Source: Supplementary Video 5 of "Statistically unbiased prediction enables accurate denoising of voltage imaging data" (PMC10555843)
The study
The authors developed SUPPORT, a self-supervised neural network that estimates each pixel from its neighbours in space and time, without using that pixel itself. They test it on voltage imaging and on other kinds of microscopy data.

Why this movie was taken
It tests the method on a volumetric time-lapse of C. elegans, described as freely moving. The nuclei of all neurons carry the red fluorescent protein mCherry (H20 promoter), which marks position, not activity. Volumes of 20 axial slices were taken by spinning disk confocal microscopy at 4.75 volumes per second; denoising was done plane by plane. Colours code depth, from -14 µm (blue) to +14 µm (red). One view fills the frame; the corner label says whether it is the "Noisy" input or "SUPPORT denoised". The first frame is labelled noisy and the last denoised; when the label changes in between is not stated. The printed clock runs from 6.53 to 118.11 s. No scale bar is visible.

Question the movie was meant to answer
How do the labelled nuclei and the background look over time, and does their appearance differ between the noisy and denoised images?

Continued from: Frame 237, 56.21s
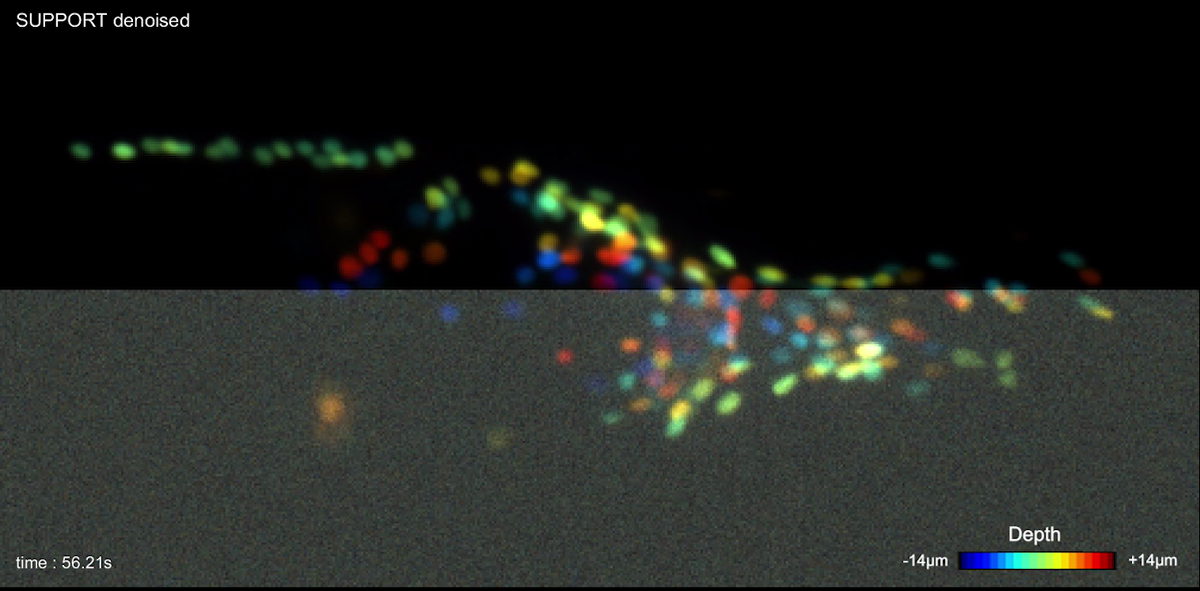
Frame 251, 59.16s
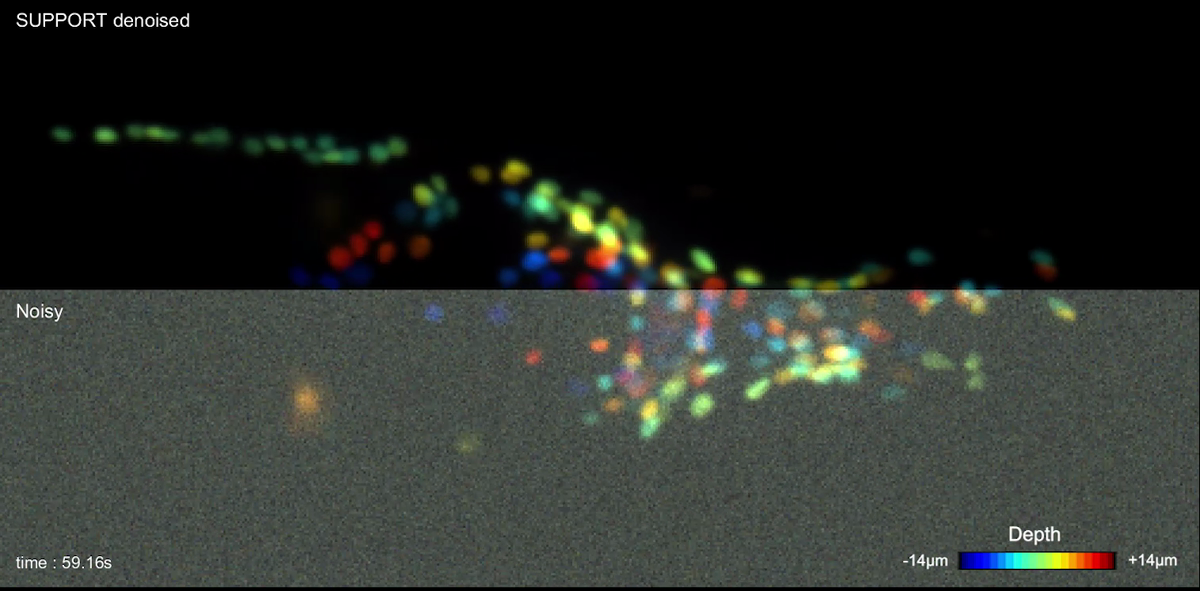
The worm completes its head extension, pauses briefly, then shortens the head past where it began. The distance from the front of the ventral cord to the nose grows by about 6% until roughly 57.3 s and barely changes until 57.7 s. It then falls by about 9%, fastest at first, probably as longitudinal head muscles contract.

The cord, which lengthens by about 4% during the extension, keeps nearly all of that length during the retraction and slides back almost intact, accounting for about a fifth of the nose's retreat. Trunk and head are thus not locked together, as when the trunk shortened before the head near 52 s. The cord's rear also swings ventrally, suggesting a slight trunk bend.

The faint dorsal nucleus ends about 5% farther from the ventral nuclei than at full extension, supporting constant-volume thickening, and some dorsal ring nuclei become rounder. Depths mostly hold.

A "Noisy" label now confirms the dorsal half as raw input. Bright nuclei survive its grain, while faint ones lose contrast.

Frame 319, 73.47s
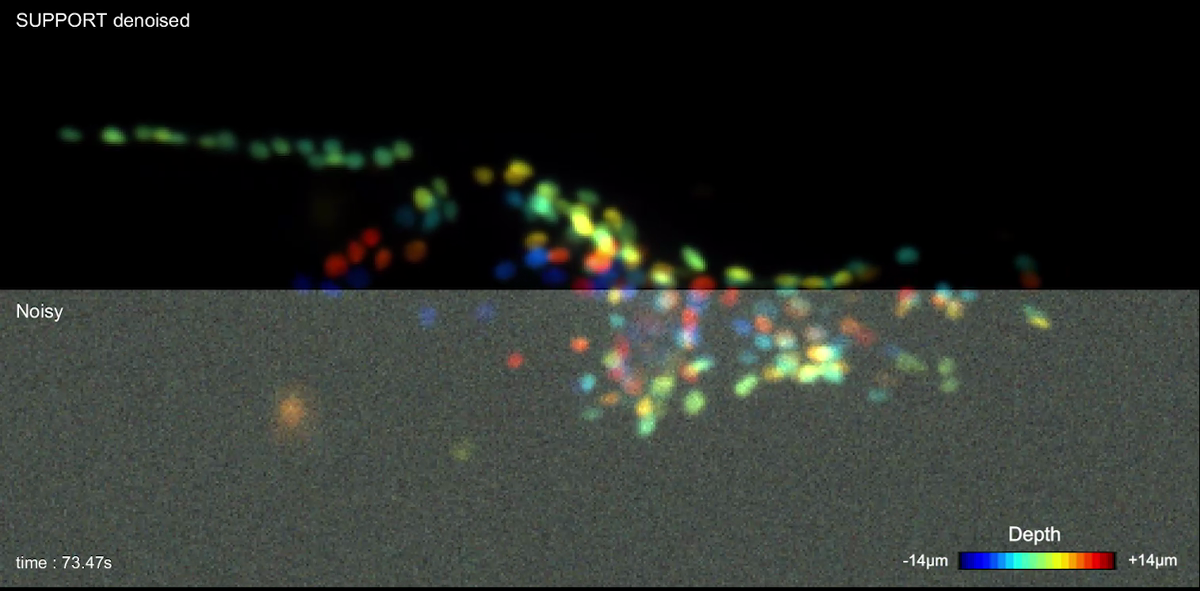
The worm runs through several head cycles rather than one. The distance from the front of the ventral cord to the nose falls by about 6% by 61.7 s and rises by roughly 11% by 66.1 s, probably as head muscles relax. It dips by about 4% at 67.8 s and grows again by about 8% to a peak near 69.5 s, when the cord's front supplies only about a quarter of the nose's advance. It then drops by about a tenth by 71.4 s, recovers slightly and ends short. The cord changes little in length, apart from a brief shortening near 70 s, so head and trunk act largely apart here. A small forward shift of the whole body adds to the third extension.

By the end, the cord lies slightly ahead of where it began and the brightest ventral ganglion nuclei are back in place, yet lateral nuclei behind the probable nerve ring and the diffuse spot lie farther back. This opposite net displacement hints at tissue sliding past the body wall, though a difference in bend could also give it. The diffuse spot also ends about 3% farther from the cord, fitting constant-volume thickening. Depths mostly hold.

The split view stays fixed: bright nuclei remain traceable through the raw grain, and faint deep ones barely stand out.

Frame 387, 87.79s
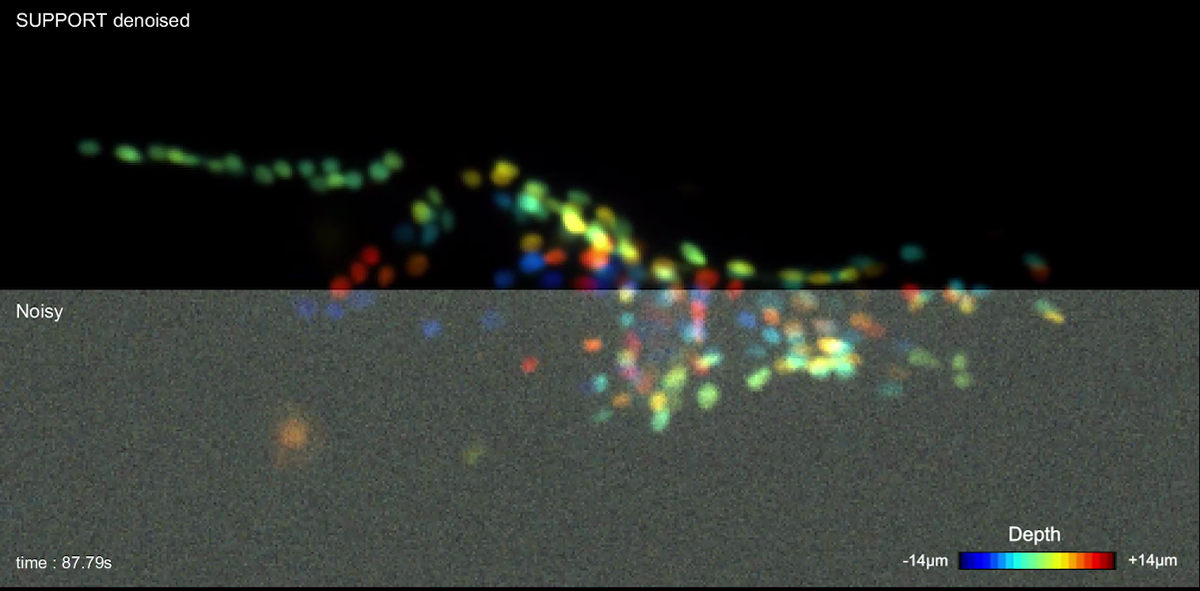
The worm lurches forward and back, repeats its head cycle, then adds a trunk bend. After 74.5 s the nose shoots out, lengthening the head by about a tenth, and the ventral cord supplies more than a third of that advance. By 77.5 s everything is pulled back, the head losing about 11% and the cord sliding back at unchanged length. The body thus travels as well as deforms, perhaps in a brief attempt to crawl each way. The head lengthens again by about 13% by 81.1 s, dips by 6%, peaks near 84.6 s and ends about 9% shorter. Dorsal ring nuclei lengthen and round up again with each cycle, as expected of elastic tissue.

From about 84 s the cord shortens by roughly 8%, mainly as its front moves back. In the last 2.3 s it dips inward, and nearby lateral nuclei and the diffuse spot shift dorsally with it while the head stays nearly level. A shorter, concave ventral side fits ventral body wall muscle contraction, though mCherry cannot show which motor neurons drove it.

Ventral ganglia end slightly farther back and dorsal ring nuclei farther forward, an opposition that bending alone could produce. Depths mostly hold. Deep nuclei carried into the raw half remain visible but lose contrast.

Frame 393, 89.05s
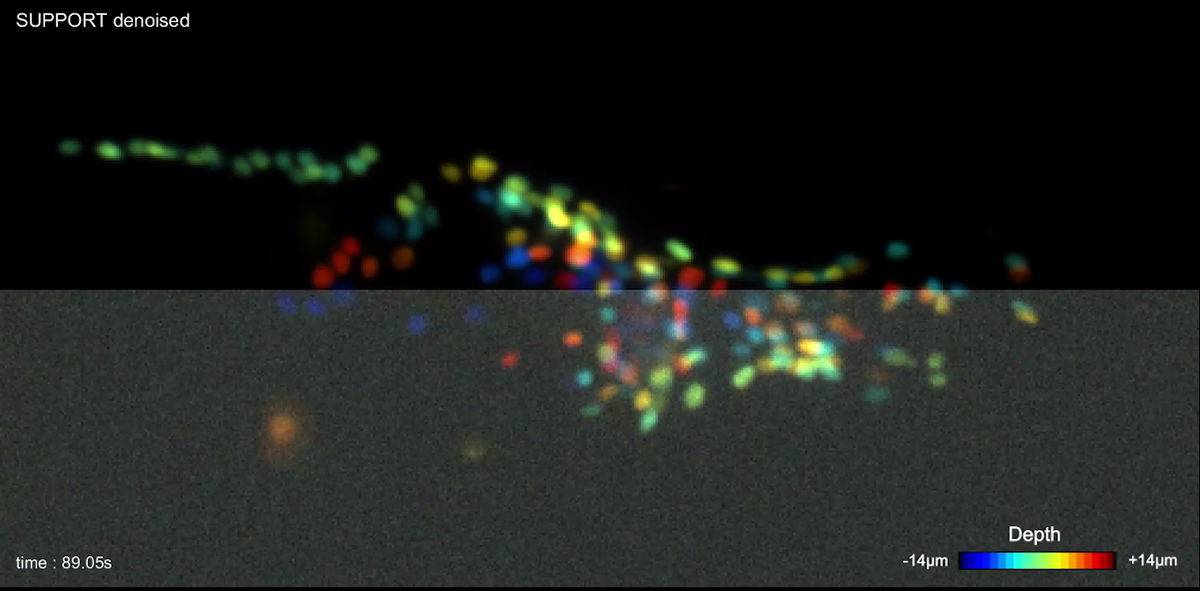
The worm slides backward while its ventral trunk bend starts to relax. Nearly all nuclei retreat, but unevenly: the ventral cord and nose move back about twice as far as the dorsal ring nuclei, so this is not purely stage movement or rigid drift. Brief backward crawling remains possible. The front of the cord to the nose keeps its length, because shortening ahead of the ring is offset by lengthening behind it.

The inward dip of the cord flattens, and nearby lateral nuclei shift back toward the ventral side. Between the cord and the ventral ganglia, the ventral side lengthens by about 5%, whereas the faint dorsal nucleus comes about 5% closer to the dorsal ring. That opposition fits ventral body wall muscle relaxing, perhaps as dorsal muscle contracts; mCherry cannot show either. Depths hold.

The "Noisy" label disappears by 88.42 s and the grey grain then fades, probably a return to denoised data. The same deep nuclei persist in continuous motion, and the ring haze remains.

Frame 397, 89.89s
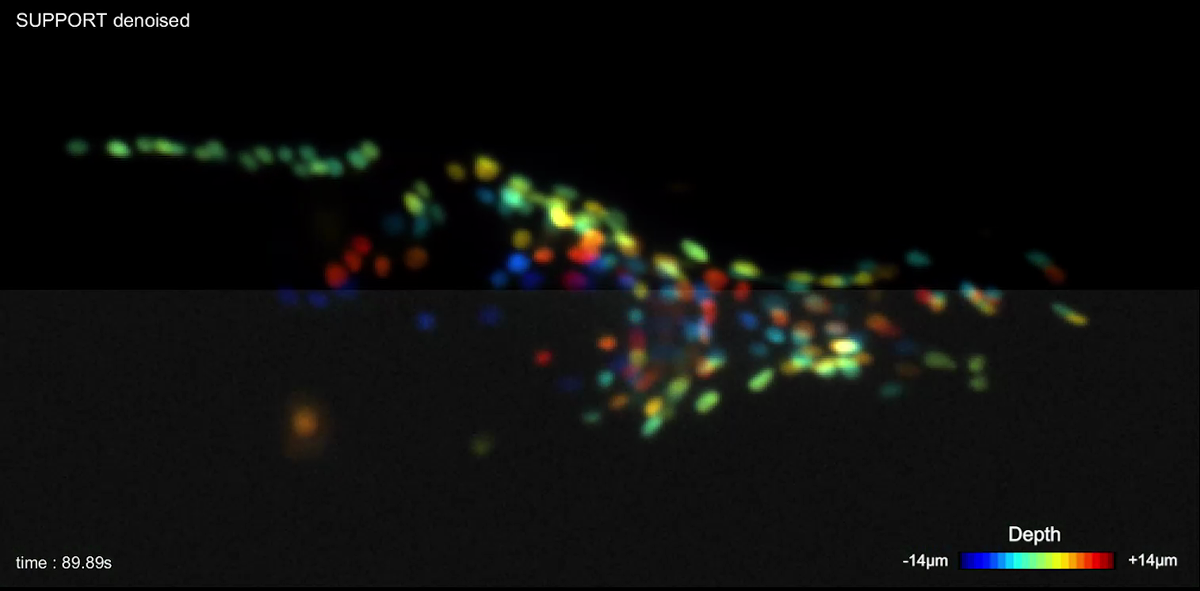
The worm ends its backward slide and pushes its head forward again, probably as head muscles relax while body fluid stays under pressure. The nose is almost still until about 89.26 s, then advances at a fairly steady rate, and the front of the ventral cord to the nose lengthens by about 5%. The front of the cord barely moves while its rear creeps forward, so whole-body crawling or stage movement contributes little.

Some lateral tissue probably slides forward past the body wall, perhaps carried by the pharynx. Two lateral nuclei behind the probable nerve ring advance several times farther than the ventral ganglion nuclei and at least three times as far as the faint dorsal nucleus. Dorsoventral bending should put the middle between its two sides, so it cannot easily explain this. Lateral nuclei at the opposite depth extreme advance less but still outpace both, so sliding is uneven; a slight left-right bend, toward or away from the viewer, could add to the difference. Depths mostly hold.

Nose nuclei lengthen, from stretch or motion during acquisition. As the remaining grain fades, a faint deep nucleus behind the ring becomes easier to see, but the ring haze stays.

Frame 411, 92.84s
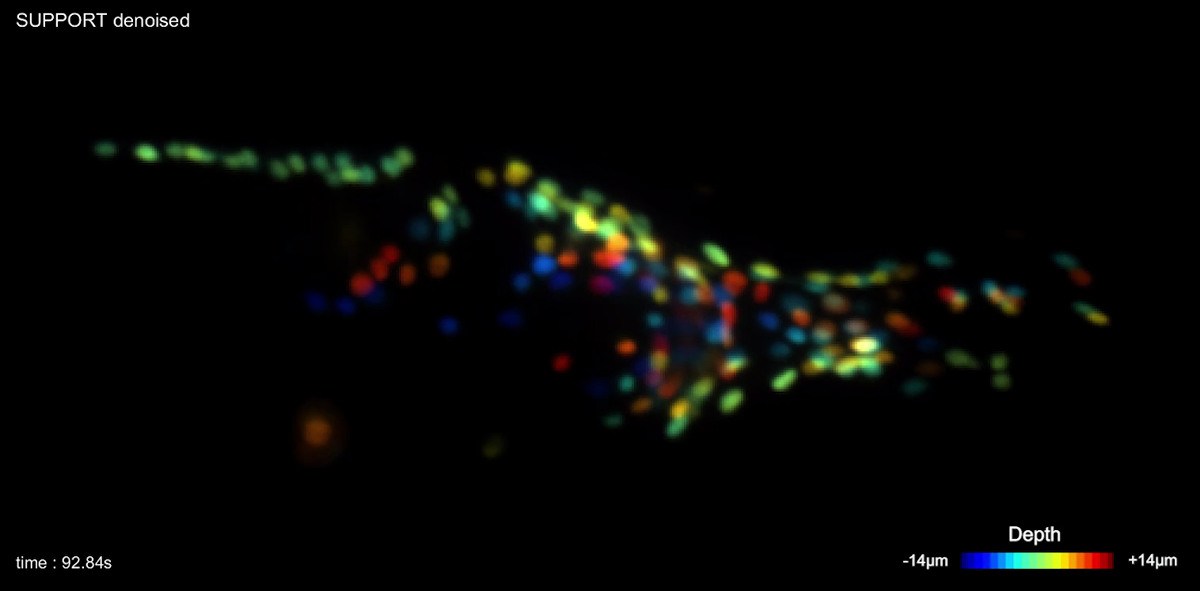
The worm makes two quick forward steps separated by a slower head retraction. By 90.32 s cord and nose have advanced almost equally, so this is whole-body movement, perhaps crawling or movement relative to the stage. The front of the ventral cord to the nose then shortens by about 5% until 92.42 s while the cord barely moves, probably as head muscles contract. In the last 0.42 s the nose leaps forward, the cord supplying roughly half the travel, and the head regains about 3%.

Overall, the ventral side between cord and ventral ganglia shortens by about 6%, while the faint dorsal nucleus ends some 7% farther from the dorsal ring. That reverses the earlier unbending and fits ventral muscle contraction.

During the retraction, a lateral nucleus behind the ring draws back while ventral ganglion nuclei creep forward and the dorsal nucleus stays still, further support for inner tissue sliding. Depths mostly hold. Grain is gone by 90.32 s, yet the ring haze remains.

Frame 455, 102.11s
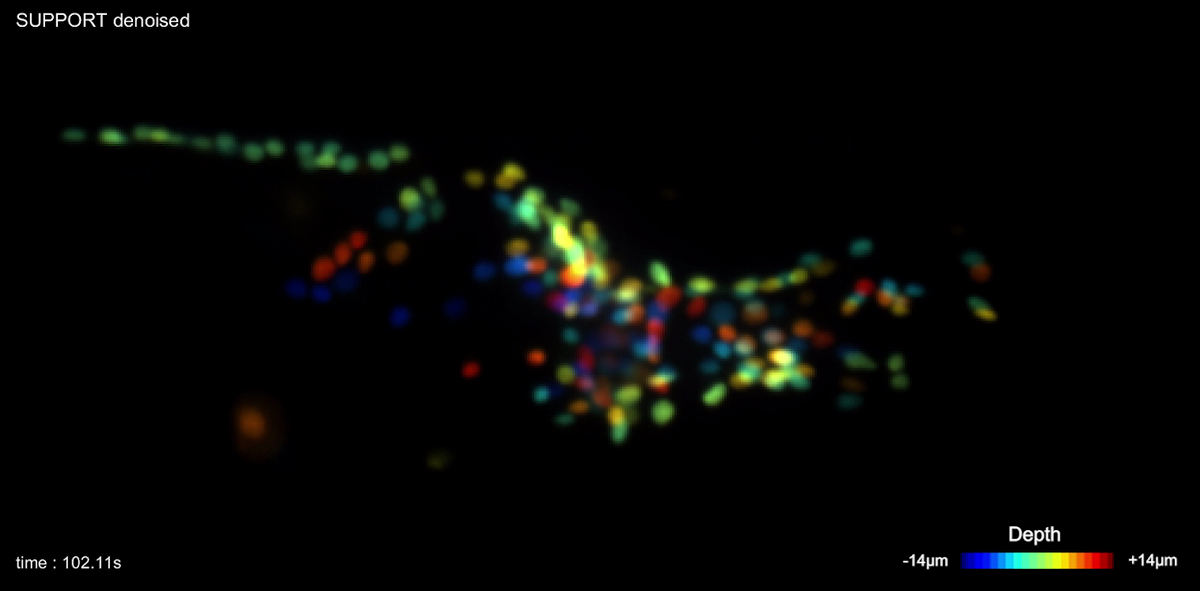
The worm holds a long head posture for several seconds, then retracts slowly and finally fast, while its trunk lengthens. The head lengthens slightly by 93.5 s and changes little until about 97.5 s, then loses about 5% by 100.6 s as the cord moves forward, its front leading. In the last 1.5 s the nose shoots back and the distance from the cord's front to the nose falls by a further 9%, probably as longitudinal head muscles contract; the cord's slide supplies about a third of the nose's retreat.

During this pull, lateral nuclei behind the probable nerve ring retreat several times farther than the ventral ganglion nuclei and more than twice as far as the dorsal ones, again favouring sliding past the body wall over dorsoventral bending alone. The faint dorsal nucleus ends about 3% farther from the ventral side and a dorsal ring nucleus rounds up, fitting constant-volume thickening and elastic recoil. The cord ends about 12% longer, gaining mostly after 97 s, through both the slow and the fast shortening of the head. That opposite change fits fluid displaced into the trunk, or trunk muscle relaxing as head muscle contracts. Depths mostly hold.

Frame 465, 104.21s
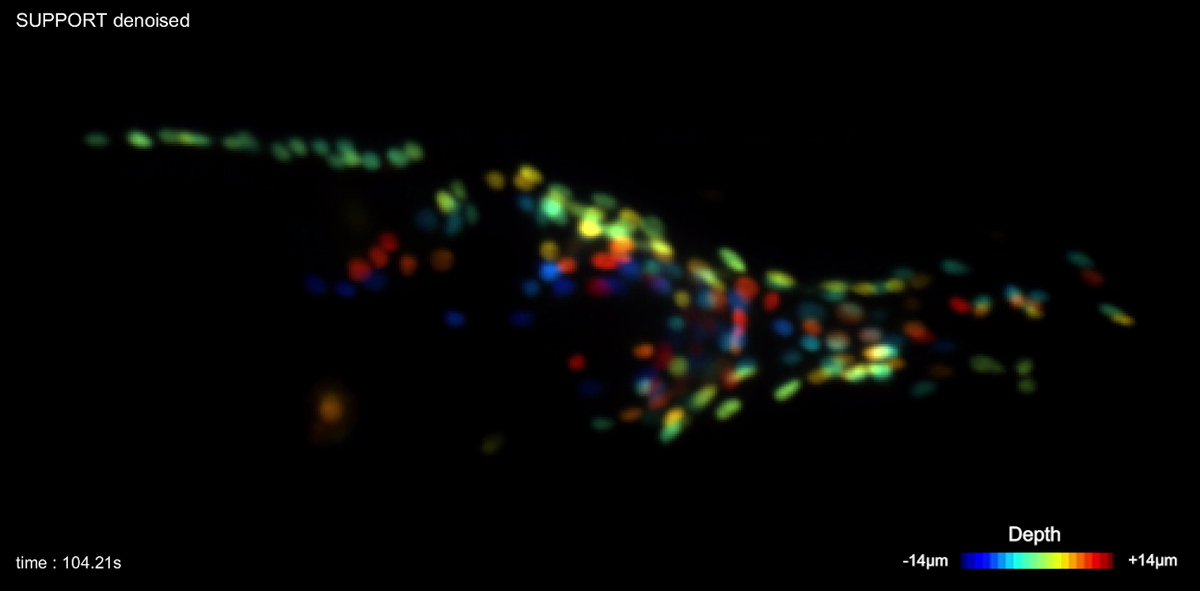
The worm reverses its strong retraction with an equally strong head extension, probably as longitudinal head muscles relax and pressurised body fluid pushes the nose out. After a final slight retreat until about 102.7 s, the nose advances, fastest from 103.2 to 103.8 s, and the distance from the front of the ventral cord to the nose grows by about 17%. The cord's front shifts forward only slightly and its rear more, shortening the cord by about 5%, so the trunk again changes length opposite to the head and crawling or stage movement contributes little.

The steep ventral ganglia flatten, nuclei around the probable nerve ring spread apart, and dorsal ring nuclei change from round to elongated, still so as movement slows. The diffuse spot comes about 6% closer to the cord, again fitting constant-volume thinning.

A lateral nucleus behind the ring advances about four times as far as neighbouring ventral ganglion nuclei and twice as far as the faint dorsal nucleus, so tissue sliding again explains more than dorsoventral bending alone. Depths mostly hold, and denoising keeps these nuclei traceable even during the fast phase.

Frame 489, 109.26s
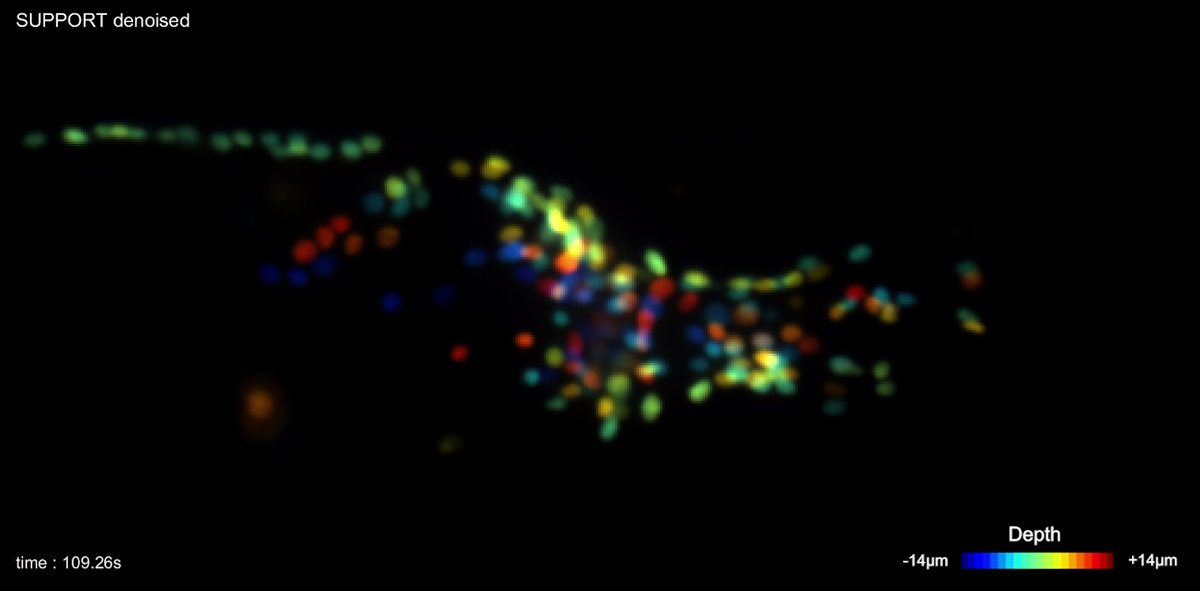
The worm undoes most of its strong extension with another retraction, then slides backward without shortening the head further. After a near-still second, the distance from the front of the ventral cord to the nose falls by about 11%, fastest between about 105.9 and 106.7 s, probably as longitudinal head muscles contract. The cord lengthens by about 8%, mostly during this pull, so displaced body fluid stretching the trunk regains support, though trunk muscle relaxation would look similar.

From about 107.6 s the cord and nose retreat almost equally, but the faint dorsal nucleus hardly moves. Stage movement alone cannot explain this; brief backward crawling is possible.

Overall, a lateral nucleus behind the probable nerve ring retreats about three times as far as both the brightest ventral ganglion nuclei and the faint dorsal nucleus, again favouring sliding of lateral or inner tissue. Dorsal ring nuclei round up, and the faint dorsal nucleus ends about 3% farther from the ventral ganglia, fitting constant-volume thickening. Depths mostly hold.

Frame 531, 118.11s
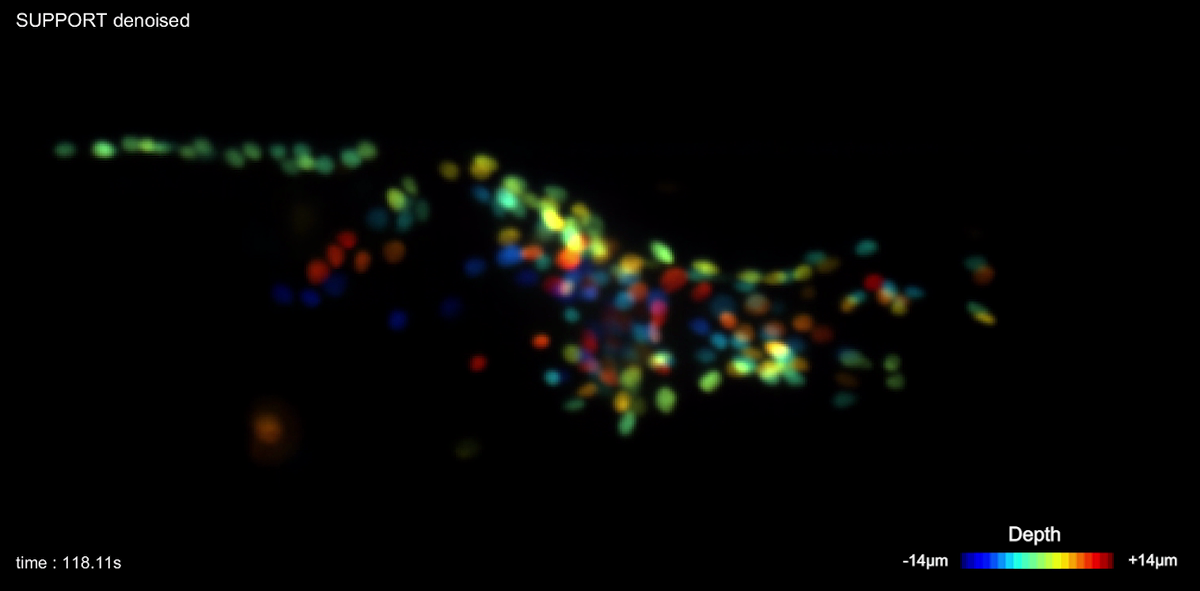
The worm first shortens head and trunk together, then pushes its head out, holds it and pulls it back. By 110.7 s the distance from the front of the ventral cord to the nose falls by about 8% and the cord shortens by about 4%. The diffuse spot moves about 8% farther from the cord, fitting constant-volume thickening. By 113.7 s the head lengthens by more than a quarter while the cord shortens by a further 13%, so trunk muscle contraction probably pressurises fluid that extends a relaxing head. The long posture lasts until about 116.6 s, then the head loses about a tenth as the cord lengthens by about 5%, probably through contraction of head muscle and relaxation of the trunk.

Dorsal ring nuclei stay elongated throughout the hold and round up afterwards, strongly favouring tissue stretch over acquisition blur. A lateral nucleus behind the ring travels two to three times as far as the brightest ventral ganglion nuclei and the faint dorsal nucleus during the extension. During the retraction, lateral nuclei at both depth extremes travel at least four times as far as those two, again favouring sliding over bending.

Depths mostly hold. The same denoised pattern returns with posture, arguing against invented nuclei, although the ring haze remains.

